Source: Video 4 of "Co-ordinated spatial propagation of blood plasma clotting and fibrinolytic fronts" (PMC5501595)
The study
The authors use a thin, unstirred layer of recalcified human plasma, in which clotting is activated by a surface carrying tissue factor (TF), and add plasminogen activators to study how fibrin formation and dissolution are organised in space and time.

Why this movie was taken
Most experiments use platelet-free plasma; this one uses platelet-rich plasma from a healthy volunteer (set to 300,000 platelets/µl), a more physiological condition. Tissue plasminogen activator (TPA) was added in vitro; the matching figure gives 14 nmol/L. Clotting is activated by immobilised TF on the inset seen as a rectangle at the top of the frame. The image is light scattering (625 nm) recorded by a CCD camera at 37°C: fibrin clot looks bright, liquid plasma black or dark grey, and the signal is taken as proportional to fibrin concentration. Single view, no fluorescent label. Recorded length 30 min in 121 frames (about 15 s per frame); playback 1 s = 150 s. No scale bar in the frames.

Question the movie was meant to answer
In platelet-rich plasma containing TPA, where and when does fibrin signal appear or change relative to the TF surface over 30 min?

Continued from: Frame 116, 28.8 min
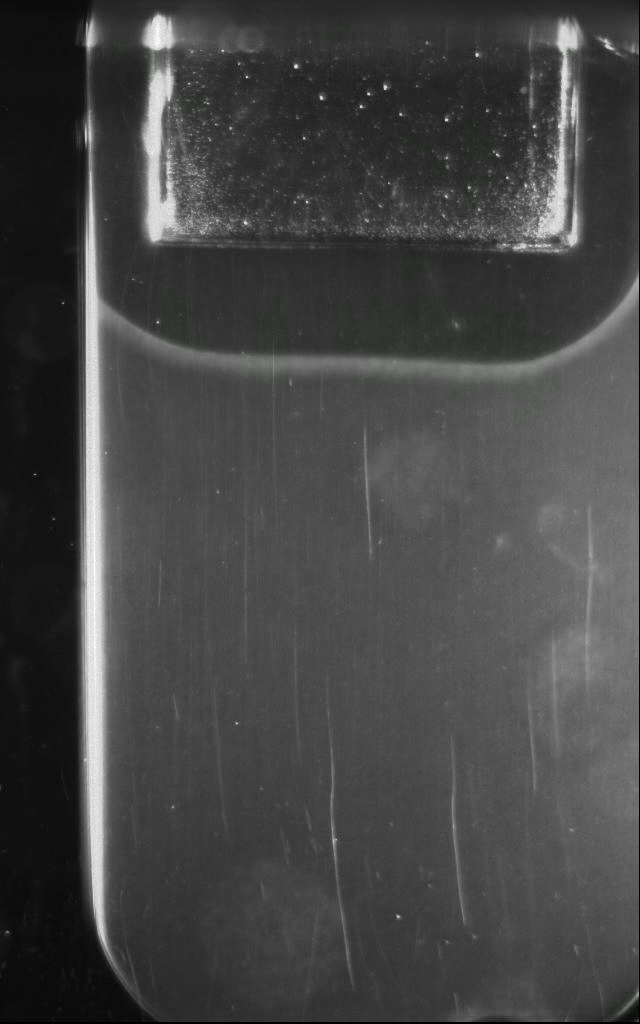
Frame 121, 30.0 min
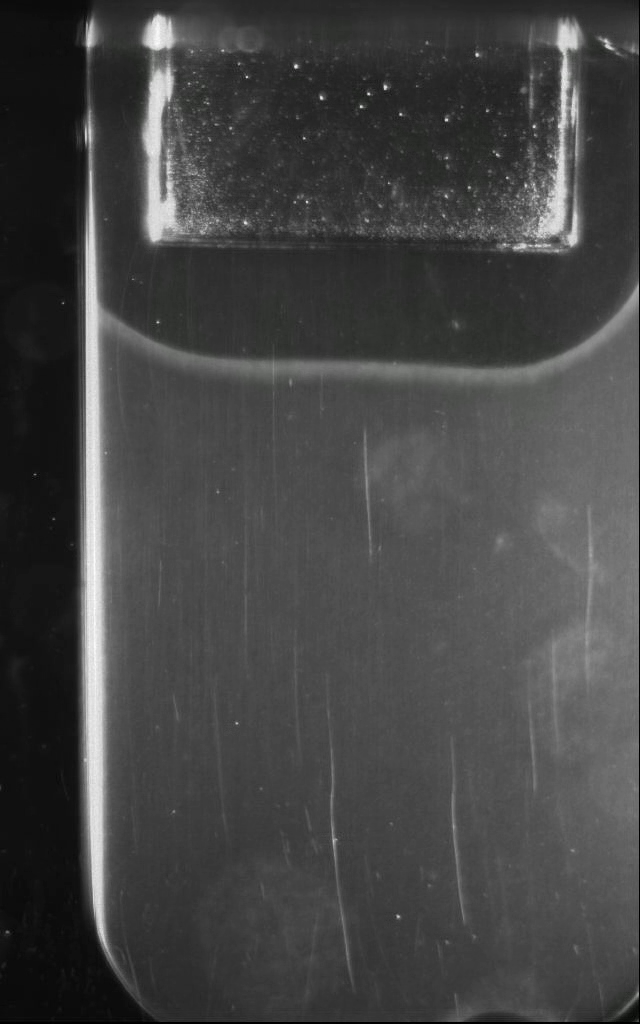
The band is still turning over at the last frame: plasmin clears fibrin at its inner edge while new fibrin probably forms ahead. Over this short interval both edges creep outward together, along the front and where the band meets the side walls, so the band's width does not measurably change.

The foci in the open plasma stay centred in place as faint, diffuse patches, suggesting weak local formation held close to balance by lysis. At the far end, the middle of the patch that recently brightened now falls below its level before that clotting, inside a brighter rim. This is probably another focus dissolving from inside, and it becomes nearly as dark as the main gap, although it lies partly outside the field.

By 30 min, this platelet-rich plasma has neither clotted solid nor stopped clotting. TF started the fibrin, but fibrin now persists only as a thin band well away from it and as weak foci, probably where fresh fibrinogen meets thrombin before plasmin catches up. Platelets have not visibly stabilised the clot against this TPA dose. In the study's platelet-free movie with TPA, fibrin leaves the TF face later (about 15–17 min) and the front advances more slowly, but the plasma and dose may not match, so the difference cannot be assigned to platelets alone.

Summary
In this platelet-rich plasma, thrombin builds fibrin while plasmin, made by TPA mainly on fibrin, removes it. Fibrin became distinct at the TF face by about 0.8 min and spread outward. From about 7.2–7.8 min a gap opened between face and clot, where the fibrin was oldest. By 12.2 min the gap had rounded the inset's lower corners, and the clot was becoming a travelling band. The band moved outward until 30 min; it thinned until about 21–25 min and then held a nearly constant width, probably through new clotting ahead and lysis behind. Fibrin lasted about 6.6 min at one place early on and about 5.4 min late. Weaker foci arose away from the inset: one deep in the plasma from about 3.5–4 min, two more by 8.2 min, and others later. They drifted at first and then stayed put. The main band absorbed one by about 25 min, while others spread into faint rings and discs. Fibrin never visibly returned behind the band. Diffusing activators, thrombin feedback and platelet membranes probably sustained the front, but the movie cannot rank them.

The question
Fibrin appears first on the TF surface (by 0.8–2.2 min) and thickens outward. It then disappears from the surface side (gap clear at 8.2 min) while the front continues. Fibrin thus becomes a moving band, seen at 14.8, 21.2 and 30.0 min, with a dark, fibrin-poor zone between it and the TF. Separate weak foci also appear in the bulk, faint by 5.2–8.2 min and clearest at 14.8–21.2 min.

The movie answers where and when the signal changes clearly. It answers why only partly: scattering cannot separate fibrin from platelets directly. The study's platelet-free movies help. Without TPA, fibrin stays on the TF face for 30 min; with TPA, a similar gap opens without platelets, at about 15–17 min. So lysis, not platelet contraction, is the likelier cause of the gap. Plasma samples and doses may differ between these movies, so timing differences cannot be assigned to platelets.

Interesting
1. *The front slows little.* From 8.2 to 30 min its distance from the TF face nearly triples, and its pace is steady after about 18 min; diffusion from the surface alone would give about a doubling, as seen in the platelet-free TPA movie. This suggests self-sustained thrombin generation, perhaps helped by platelets (moderately sure). Test: block factor XI or factor IXa and image a fluorogenic thrombin substrate, with and without platelets from one donor.

2. *Platelet-rich plasma loses scattering behind and ahead of the clot.* The lysed zone is about a third darker than the original plasma, and plasma just ahead of the front darkens by 6–10%. Both recur in the study's other platelet-rich movie and are almost absent without platelets, so inset shading is a minor cause. Platelets may clump, as in aggregometry, where clumping makes plasma clearer (PMC5638243), or be carried with the clot (darkening clear, mechanism a guess). Test: label platelets and fibrinogen separately, and repeat with αIIbβ3 or myosin inhibitors.

3. *Distant foci drift, spread as rings, and one fuses with the band without fibrin returning behind.* Drift suggests suspended triggers such as procoagulant platelets, particles or microparticles; microparticles cause isolated clots in some patients' plasma (PMC3909194). Some rings later fill in to faint discs, so not every dim centre is lasting lysis (fusion and drift clear, triggers a guess). Test: inhibit factor XIIa, filter microparticles, omit TF, or add fresh fibrinogen behind the band.

